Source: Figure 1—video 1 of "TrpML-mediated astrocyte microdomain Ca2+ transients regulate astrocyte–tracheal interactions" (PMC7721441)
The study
The authors image calcium near the membrane of astrocytes in the Drosophila larval central nervous system, and ask how calcium signals in the fine astrocyte processes arise and what they do.

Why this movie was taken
It is part of the basic description of astrocyte calcium in untreated wildtype animals. The central nervous system was acutely dissected from an early third-instar larva and kept in imaging buffer with 1.2 mM calcium. Astrocytes express myr-GCaMP5a, a membrane-tethered calcium sensor driven by alrm-Gal4 (shown in grey, brighter when calcium rises). The view is the ventral nerve cord, at about the midpoint of the neuropil along the dorsoventral axis. One panel, a single focal plane, spinning disk confocal with a 40X water-dipping objective. No drug or stimulus is mentioned for this movie. The printed clock runs from 0 to 358 s over 217 frames, so about 1.7 s per frame. No scale bar is visible in the two frames seen, and the orientation is not stated.

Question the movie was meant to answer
Does the astrocyte calcium signal change over time in an unstimulated preparation, and if so where, for how long and how often?

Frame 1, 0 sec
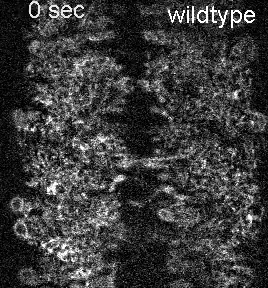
Astrocytes of the larval ventral nerve cord keep their cell bodies at the edge of the neuropil and send densely branched processes inward among axons, dendrites and synapses. The frame shows this layout: two neuropil halves filled with a fine meshwork flank a darker midline, a thin process or bundle crosses between them, and a few somata at the lateral margin appear as rings because myr-GCaMP5a is anchored in the membrane and leaves their interiors dark.

In other work, these astrocytes clear GABA and glutamate through transporters and respond to neuromodulators with calcium rises. Calcium can enter through plasma-membrane channels or be released from the ER, and pumps then remove it. A fine process has little volume for its membrane area, so even a small influx could raise its calcium sharply; a membrane-bound sensor is well placed to report this. The experiment asks whether such rises occur without a stimulus, and where, how long and how often.

At this moment the sensor signal is low and grainy across most of the arbor, with scattered brighter patches in both halves. These may be processes with raised calcium, or simply places where membrane is dense; one time point cannot separate the two. Only patches that later brighten or fade in place would reveal calcium signalling.

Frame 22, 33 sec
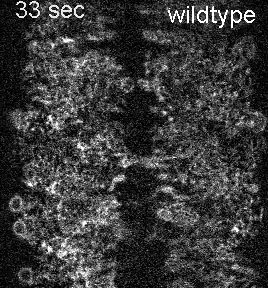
Individual patches of astrocyte arbor are probably raising and clearing calcium independently, without a stimulus. In the upper part of the half opposite the paired lateral somata, a small lateral spot is bright at the start, fades by about 19 s, relights at 23–26 s and sinks toward the mesh by 33 s, so one site can fire twice within half a minute. Just beyond it at the lateral edge, another spot appears at about 6 s and is gone by 21 s. A further spot flares near the midline crossing at about 14 s and is also gone by 21 s, so some rises last only seconds.

In the paired-somata half, a spot beside the somata dims while another begins to rise nearby, and a patch at the top of the same half switches on between 30 and 33 s. A short streak brightens near the outer edge of the opposite half from about 28 s. No rise sweeps through a whole arbor or both halves, arguing against a shared trigger here. Brief opening of plasma-membrane channels or local ER release could each produce such confined rises; the movie cannot tell which.

The stubby process at the midline and the soma rings keep similar brightness, which suggests their signal mostly reflects membrane density. One lateral soma becomes a sharper ring, so slight focal drift may contribute to weaker changes.

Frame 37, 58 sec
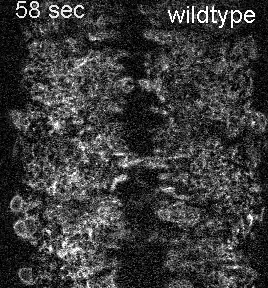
Small domains of the astrocyte arbor keep rising and recovering out of step with one another, probably as brief local calcium rises. The strongest lies near the paired lateral somata: its signal climbs from about 31 s, is highest at 38–41 s and has fallen back by about 48 s. The patch at the top of the same half is much shorter, lost in the mesh by 38 s. The fine process beside the midline crossing is faint at 33 s, brightest around 49 s and dimmer but still visible at 58 s, while the thicker stubby process next to it barely changes.

At the opposite lateral edge, a patch that was bright until about 23 s and then went dark relights between 54 and 58 s, a short distance from the spot seen there at 33 s. Reuse of one place favours a fixed set of channels or release sites, or a nearby synapse that is active again.

Decay over seconds would fit calcium being pumped out or diffusing into neighbouring branches once local entry or release stops. Still, no shared rise recruits a whole arbor. A second soma ring appears beside a lateral one, so focal drift could contribute, especially to the thin midline process.

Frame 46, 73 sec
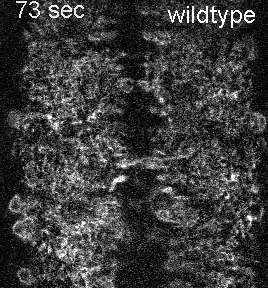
Astrocyte arbors keep producing calcium rises at scattered sites, and these range from small spots to wider domains and from a few seconds to a sustained plateau. In the upper paired-somata half, an elongated process absent at 58 s switches on by 61 s and is still bright at 73 s, which suggests sustained or repeated entry or release. In the lower part of the same half, a broader stretch of mesh is brightest at about 61–65 s and then settles, as if neighbouring branches had risen together.

In the upper part of the opposite half, clusters absent at 58 s light up by 63 s and are dimmer but still visible at 73 s. By 73 s a compact spot has appeared lower in that half, while the lateral patch that relit at 58 s is still bright. Differences in how long entry or release lasts, or in local clearance, could explain this spread.

The thin midline process has faded back into the mesh. The stubby process beside it brightens modestly from about 68 s, so its signal may not reflect membrane density alone, as I suggested earlier, although slight focal drift could contribute. No arbor-wide rise appears.

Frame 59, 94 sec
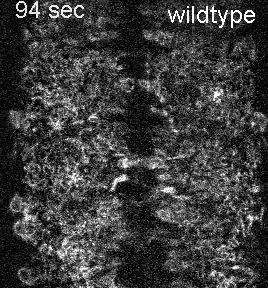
Astrocyte processes in both neuropil halves start new local calcium rises as older ones recover, probably each driven by its own entry or release. Midway along the paired-somata half, a small star-shaped cluster of branches lights up between 79 and 84 s, stays bright at 88 s, then dims but remains visible at 94 s. Its shape suggests that calcium rose together in several connected branchlets, although neighbouring processes overlapping in this plane could look the same. A faster onset than decay would fit a short influx followed by slower pumping and diffusion, with GCaMP unbinding adding to the tail.

Farther up the same half, two lateral spots switch on almost together at about 73 s and are both back in the mesh by 83–88 s, whereas the elongated process that rose at 61 s holds its plateau to 94 s. Neighbouring sites in one half therefore differ severalfold in duration.

In the upper part of the opposite half, a lateral spot fades as a patch just medial to it appears by 84 s and persists to 94 s. This could be spread along a process or two separate events. The compact spot seen at 73 s is gone within a few seconds, and the long-lived lateral patch weakens only after 94 s. A short process beside the midline brightens around 91 s. Activity still stays confined to small domains.

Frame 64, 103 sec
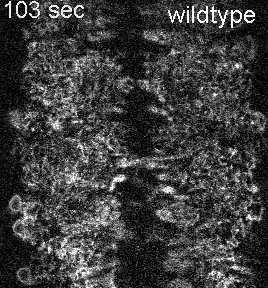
Astrocyte branchlets are clearing calcium from long-lived domains while another starts its own rise, which fits local entry or release rather than a signal shared across the arbor. In the upper paired-somata half, the elongated process that had stayed bright since 61 s drops between 96 and 98 s and reaches mesh level by 103 s, ending a plateau of about 37 s. Its abrupt fall suggests that sustained influx or release stopped. The patch in the upper part of the opposite half, visible since about 84 s, stays bright to 96 s, shrinks to a small core by 98–99 s and is nearly lost by 103 s. It fades in place without moving along a process, as expected if pumping and diffusion empty the domain.

Farther along that half, toward its lateral side, a compact cluster absent at 98 s appears by 99 s, peaks around 101 s and is already weaker at 103 s. Its onset takes only a frame or two, consistent with abrupt channel opening or ER release. The long-lived lateral-edge patch dips at 98–101 s and recovers by 103 s, so it may be maintained by repeated openings.

Membrane between the paired somata brightens to about 96 s. The beaded processes bordering the midline mostly persist, probably reflecting dense membrane. Soma rings sharpen on both sides, so slight focal drift may explain weaker changes.

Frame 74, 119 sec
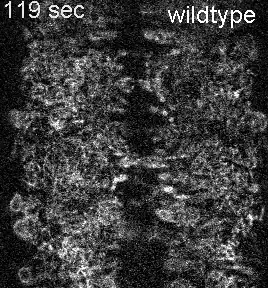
Astrocyte branchlets switch on a longer-lasting rise in one domain while nearby domains recover or fire again, so durations probably depend on local conditions. In the lower part of the half opposite the paired somata, a lateral spot absent at 108 s lights up by 111 s. It then widens into a cluster of branchlets that is still bright at 119 s. Such growth would fit calcium spreading from a first entry or release site into connected branchlets, or neighbours joining in; sustained influx could keep it high.

In the upper part of the same half, a small lateral spot flares at 106–108 s, weakens from 111 s and is lost in the mesh by 120 s, when a separate spot is bright a short distance away. Level with the midline crossing, the lateral cluster that peaked at 101 s and fell by 105 s rises again to a longer peak at 111–116 s, then fades by 120 s. A second rise at the same place within about 12 s suggests renewed entry or release there. The lateral-edge patch also dips, at about 113 s, and recovers by 116–120 s. No rise spreads between these neighbours as a visible wave.

The midline processes largely persist. One soma ring blurs, so slight focal drift may continue.

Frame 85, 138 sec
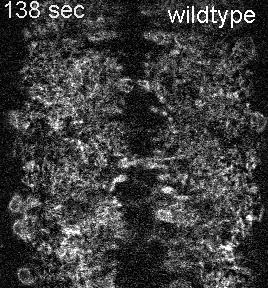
Astrocyte branchlets keep generating calcium rises at separate sites, and the longest-lived one is still strengthening. The lower domain that switched on at about 111 s brightens again in a step by 128 s and is stronger at 138 s than at 119 s, which favours sustained or repeated entry or release over slow clearance of a single pulse. In the same half, a cluster at the upper midline edge lights up at about 121 s and stays raised to 138 s.

In the upper lateral part of that half, the spot bright at 119 s dims briefly, then brightens again with company medially by 126–128 s. By 134 s it forms a short row of bright points, which weakens by 138 s. Calcium may be spreading along a branch, or adjacent branchlets may be opening their own entry or release sites in turn; the gaps between points leave the second possible.

In the other half, two lateral spots above the paired somata rise together from about 125–128 s, peak at 133 s and are fading at 138 s. Their matching onset could reflect a shared local input or connected branches. A larger cluster lower down then brightens abruptly, between 134 and 138 s. No rise crosses the midline or fills an arbor.

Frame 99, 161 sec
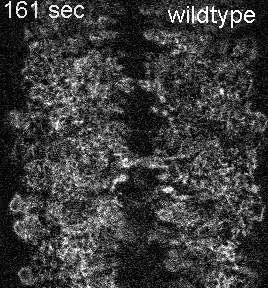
Astrocyte branchlets refire at sites that had just recovered while one domain stays active, so repeated local entry or release probably shapes how long each rise seems to last. Below the paired somata, the cluster that had just switched on peaks around 141 s, falls back by 146 s, then rises again at once to a second peak near 155 s and has faded by about 163 s. At the upper midline edge of the opposite half, the cluster raised since 121 s dips at about 140 s, grows to its strongest around 150 s and still holds part of its rise at 161 s.

In that half, the lateral-edge patch extends at 141–143 s into a short branched streak, then drops away by about 148 s. This fits calcium filling connected branchlets before clearance, though neighbours could have opened their own sites. The domain active since about 111 s is highest around 148–153 s and weakens from about 158 s, after roughly 50 s, which favours sustained or repeated influx.

Midline processes also change: the stubby one brightens for about 5 s around 148 s while the crossing beside it does not, and a bead on the opposite side flares around 153 s, then dims. They may therefore carry calcium signals on top of the dense membrane I suggested earlier. A new compact spot appears by 161 s.

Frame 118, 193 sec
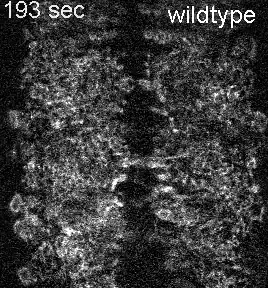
Astrocyte branchlets open new local rises while older domains recover, and one rise outlines a length of a single process, probably because calcium fills connected membrane. Beside the midline, below the crossing and opposite the paired somata, a thin L-shaped process absent at 161 s is bright by 166 s, faint at 171 s and lost by 178 s. A brief entry or release followed by quick clearance would fit.

In the upper part of the same half, the compact spot of 161 s becomes a row of points by 171 s, strong through about 180 s, then dims unevenly and is still patchy at 193 s. A similar row formed in this region around 134 s, so the same branchlets may be firing again. The cluster at the upper midline edge recovers by about 170 s, nearly 50 s after it first rose, and the domain active since 111 s is near mesh level by 166 s. Below the paired somata, curved branchlets light up at 171 s and soften by 178 s.

By 193 s, the stubby midline process begins to brighten and a short process just below it newly appears. The spot lighting up near the paired somata lies where the cluster fired at 141 and 155 s, so that site is probably being reused. No arbor-wide rise appears.

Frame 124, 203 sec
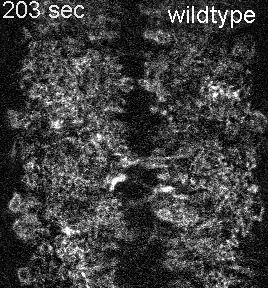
The astrocyte is raising calcium in the stubby process beside the midline, slowly enough to suggest sustained or repeated entry or release rather than one brief opening. The process strengthens over about 20 s and is brightest around 201–203 s, roughly a third above its level at 183 s, while the nearby midline crossing does not brighten with it. Focal drift alone is therefore an unlikely explanation. Because the process is never dim, dense membrane probably supplies most of its resting signal, with calcium adding to it. The short process just below it recovers by 196 s, so even close neighbours are controlled separately. A short process across the midline also gains signal by 201–203 s, perhaps by coincidence or through a shared local input.

In the upper part of the half opposite the paired somata, the fading row brightens again from about 197 s at several points. This supports repeated activity in the same branchlets, as suspected from the 134 s and 178 s episodes. The spot near the paired somata stays bright throughout, and no rise sweeps through an arbor.

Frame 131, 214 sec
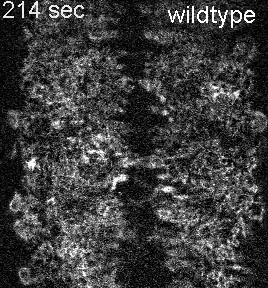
Astrocyte branchlets shut down one calcium rise within seconds while opening three others in the same neuropil half, so entry or release is probably gated separately at each site. The spot near the paired somata, bright since about 193 s, drops sharply by 204 s and merges into the mesh by 206 s. Such a fall after a sustained rise would fit influx or release stopping abruptly while pumps and diffusion clear a tiny volume.

At the lateral edge above the paired somata, a weak patch strengthens by 211 s and becomes a compact bright spot by 213–214 s. Between it and the midline, short branchlets light up over 211–214 s, and a small spot appears medial to the somata by 213 s. Their near-coincident onset could reflect shared local input or chance; no signal visibly travels between them.

The stubby midline process stays high until about 211 s, then begins to weaken. The opposite upper row dims gradually but persists, suggesting slower decline of influx or clearance there.

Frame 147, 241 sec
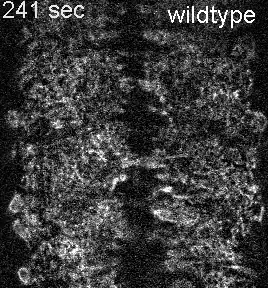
Astrocyte branchlets end the three near-coincident rises at different times, so even if a shared input started them, entry, release or clearance is probably controlled locally. The small spot medial to the paired somata is still bright at 219 s but lost by 223 s. The lateral spot above them shrinks at 223 s, is faint by 228 s and has merged into the mesh by about 233 s, roughly 20 s after onset. It fades in place, as expected if pumps and diffusion empty a small domain. The branchlets nearer the midline weaken unevenly, with one point bright again at 228–233 s, perhaps from renewed influx.

The end of the midline crossing nearest this half brightens at 233–236 s and dims by 241 s, so it may carry calcium signals too. The stubby process stays bright, dimming only slightly by 241 s, while the opposite upper row dwindles to a few points. Sharper soma outlines at 241 s suggest slight focal drift, but no arbor-wide rise appears.

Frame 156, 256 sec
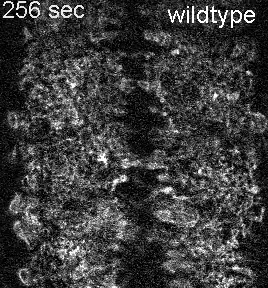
Astrocyte branchlets open and largely clear one calcium rise within about 10–15 s, then start others elsewhere, so local entry or release probably keeps being triggered without spreading between domains. In the upper neuropil on the paired-somata side, a spot appears at 244 s, becomes a compact wedge with a short stalk by 246 s, stays bright to 251 s and is nearly back to mesh level by 256 s. The stalk appears only a frame or so after the wedge, so calcium may be reaching a connected branchlet, or a neighbour may be activating.

As that site recovers, a cluster beside the midline crossing strengthens from 251 s and stays bright at 256 s. It lies among the branchlets active at 211–233 s, which favours renewed entry or release at a site that can be reused. Across the midline, the upper row regains signal by 251–256 s, again supporting repeated activity there. The cluster at the upper midline edge, quiet since about 170 s, also switches on again from 253 s with the shape it had at 150 s, so it too appears to be a fixed site.

The short midline processes stay bright throughout, consistent with sustained calcium or dense membrane.

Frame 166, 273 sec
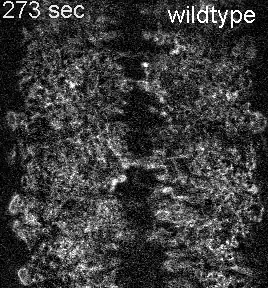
Astrocyte branchlets clear the rise beside the midline crossing over several seconds, while a separate site opens a new one, so each domain still seems to control its own calcium entry or release. The cluster on the paired-somata side stays bright to 261 s, weakens at 264–268 s and is near mesh level soon after 269 s, a rise of roughly 15–20 s. It fades largely in place, fitting pumping and local diffusion once influx or release stops. A thin oblique process leading into the crossing stands out by 268–273 s; it could have raised its calcium, or slight focal drift may have brought it into view.

Across the midline, the upper row strengthens again at 261–264 s, then shrinks mainly to its lateral end, further evidence that these branchlets reactivate. Above them, at the midline edge, a faint streak at 269 s becomes a compact bright spot by 271–273 s. The cluster farther up that edge holds its rise throughout, from 253 s to 273 s, another example of sustained entry or release beside brief events.

The stubby midline process still looks bright, but it has returned to about the level it had at the start, so its remaining signal probably reflects dense membrane rather than sustained calcium.

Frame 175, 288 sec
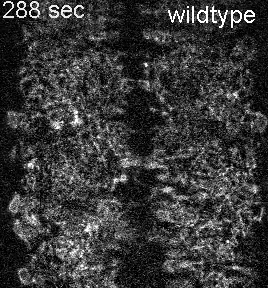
Astrocyte branchlets clear several older rises, then fire again at sites used before, so local entry or release probably recurs at fixed places without one signal spreading through the arbor. In the upper paired-somata half, a small cluster peaks at 275–278 s but is lost in the mesh by 283 s, and the cluster near the top of the opposite half fades from 278 to 284 s, ending a rise of about 30 s. This could be coincidence or the end of a shared input.

Farther down the paired-somata half, a short forked cluster absent at 286 s is bright by 288 s. It has the position and wedge-and-stalk shape of the rise at 246 s, so the same branchlets have probably refired after about 43 s. A patch beside it barely changes and may simply be dense membrane. A lateral spot above the paired somata also brightens, where one flared at 213 s and earlier at 133 s, so that site is reused as well.

The compact midline-edge spot dips at 278–279 s, recovers by 281 s and weakens again at 288 s, as if maintained by repeated short openings. The stubby midline process dims but persists, while the oblique process leading into the crossing fades into the mesh. Slight soma blurring leaves focal drift possible for these weaker changes.

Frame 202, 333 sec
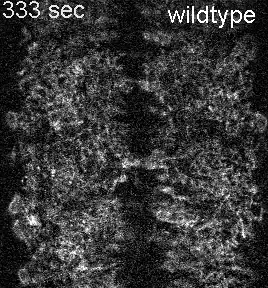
Astrocyte branchlets clear the rises seen at 288 s while other sites take their turn, so local calcium entry or release probably remains the rule more than five minutes into an unstimulated recording. On the paired-somata side, the forked cluster is still bright at 294 s but lost in the mesh by about 303 s, while the patch beside it stays nearly unchanged, as expected if it is dense membrane. The midline-edge spot brightens again from 290 to 294 s before vanishing by 298 s, its third peak at roughly 8–10 s spacing.

In the opposite half, an upper lateral spot begins to rise at about 304 s, is strongest near 309–311 s, stays raised to about 322 s and is gone by 325 s. It lies where a spot flared at 106–108 s, so that site may be used again after some 200 s. Beside the lower paired soma, a spot strengthens by 318 s and stays bright at 333 s, perhaps from sustained influx where processes leave the cell body. It sits on a slow brightening that began minutes earlier, and two somata on this side brighten together near 320 s, so focal drift could contribute there. A thin process near the opposite lateral soma stands out at 333 s. The midline processes largely persist, and no arbor-wide rise appears.

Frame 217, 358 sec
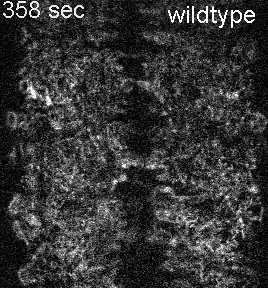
Astrocyte branchlets are still opening new calcium rises when the recording ends, so local activity persists for about six minutes without an applied stimulus and shows no obvious run-down. In the upper paired-somata half, a wedge with a short stalk, absent at 333 s, is bright at 336–341 s, dimmer at 344 s and near mesh level by 349 s. The same shape appeared in the same place at 246 and 288 s, so these branchlets have probably fired three times, some 43–48 s apart and for about 10 s each. A fixed cluster of channels or release sites, or a synapse that is repeatedly active, could give such timing.

Toward the lateral edge of that half, a compact cluster lights up between 349 and 354 s. A point medial to it, faint at 354 s, is strong by 358 s, while a dim gap separates them. Calcium could be spreading along a process that partly leaves the plane, or a neighbour could be opening its own entry or release site.

In the opposite half, the lateral end of the upper row flares at 336–343 s, weakens by 350 s, then partly returns by 356 s, which fits repeated influx or release. This is a different site from the upper lateral spot of 311 s. The spot beside the lower paired soma fades by 349 s. No arbor-wide rise appears in the frames.

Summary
Larval astrocytes send branched processes from somata at the neuropil edge into both halves of the ventral nerve cord, where myr-GCaMP5a reports calcium close to the membrane. Throughout the recording, small groups of branchlets brightened and recovered out of step, probably because calcium entered or was released locally and was then pumped out or diluted by diffusion.

A spot near the midline crossing flared at about 14 s and was gone by 21 s. An elongated process in the paired-somata half held a plateau from 60 to 97 s. One lower domain switched on at about 111 s, grew in steps and weakened only after 158 s. A patch at the lateral edge opposite the paired somata was bright until about 23 s, then again from 55 to about 147 s with two brief dips. A wedge with a stalk fired at 246, 288 and 338 s. The lateral end of an upper row was active from the first frame and in many later episodes. A stubby midline process, bright at rest probably from dense membrane, brightened briefly at 148 s and more slowly to 203 s. New rises were still opening at 349–358 s. No rise filled an arbor or crossed the midline as a wave, and the mean signal of each half stayed within about 6% of its slow trend.

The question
Yes, the signal changes without an applied stimulus. Local rises greatly outnumber equally large dips (292 against 6), so noise does not explain them. They occur in small domains scattered through both halves, with additional changes in midline processes. Somata show only slow changes, some shared between somata on the same side, which suggests focal drift rather than calcium transients.

Clear rises last about 5–17 s at half height, typically about 8 s, with a few plateaus of about 35–90 s. Between 44 and 53 rises were detectable in this plane each minute, with no run-down. Individual sites can refire after about 10–50 s, or only after minutes, and many rose once. A single plane, grainy signal and slow structural drift limit weak events and absolute rates. Dissection alone does not create this activity: the study's intact first-instar movie also shows scattered local rises, as do undissected second-instar larvae, where events averaged 3.7 s and often recurred in the same area (PMC5348542). In that work they were rarely seen after dissection, so the preparation matters. Neurons in the dissected tissue may still be active.

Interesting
1. Some sites are reused: the wedge with a stalk three times at 43–48 s spacing, a cluster at the upper midline edge at 121–168 and 253–283 s with the same shape, and a lateral spot above the paired somata at 133, 213 and 290 s. Stable clusters of channels or ER release sites, or active neighbouring synapses, could explain this. Confidence is high for reuse and low for its cause. Volumetric imaging with a second membrane marker and labelled neurons would test it.

2. Durations differ widely between neighbours, from 5 s flares to plateaus of tens of seconds. Stepwise growth, brief dips and immediate second peaks (141 and 155 s below the paired somata) suggest that many long rises are repeated openings. Confidence is moderate. Faster imaging, removal of external calcium, and separate block of ER release or pumps would help. The study's trpml mutant movie shows very few rises (2 strong ones against 96 here), which would fit a need for that channel, but its resting signal is close to noise, so this comparison is only suggestive.

3. Three nearby sites rose almost together at 211–214 s but ended separately, which could reflect shared input with local termination. Confidence is low: rises across the whole plane did not start together more often than expected by chance. Paired neuronal imaging and silencing of action potentials would test for local coupling.

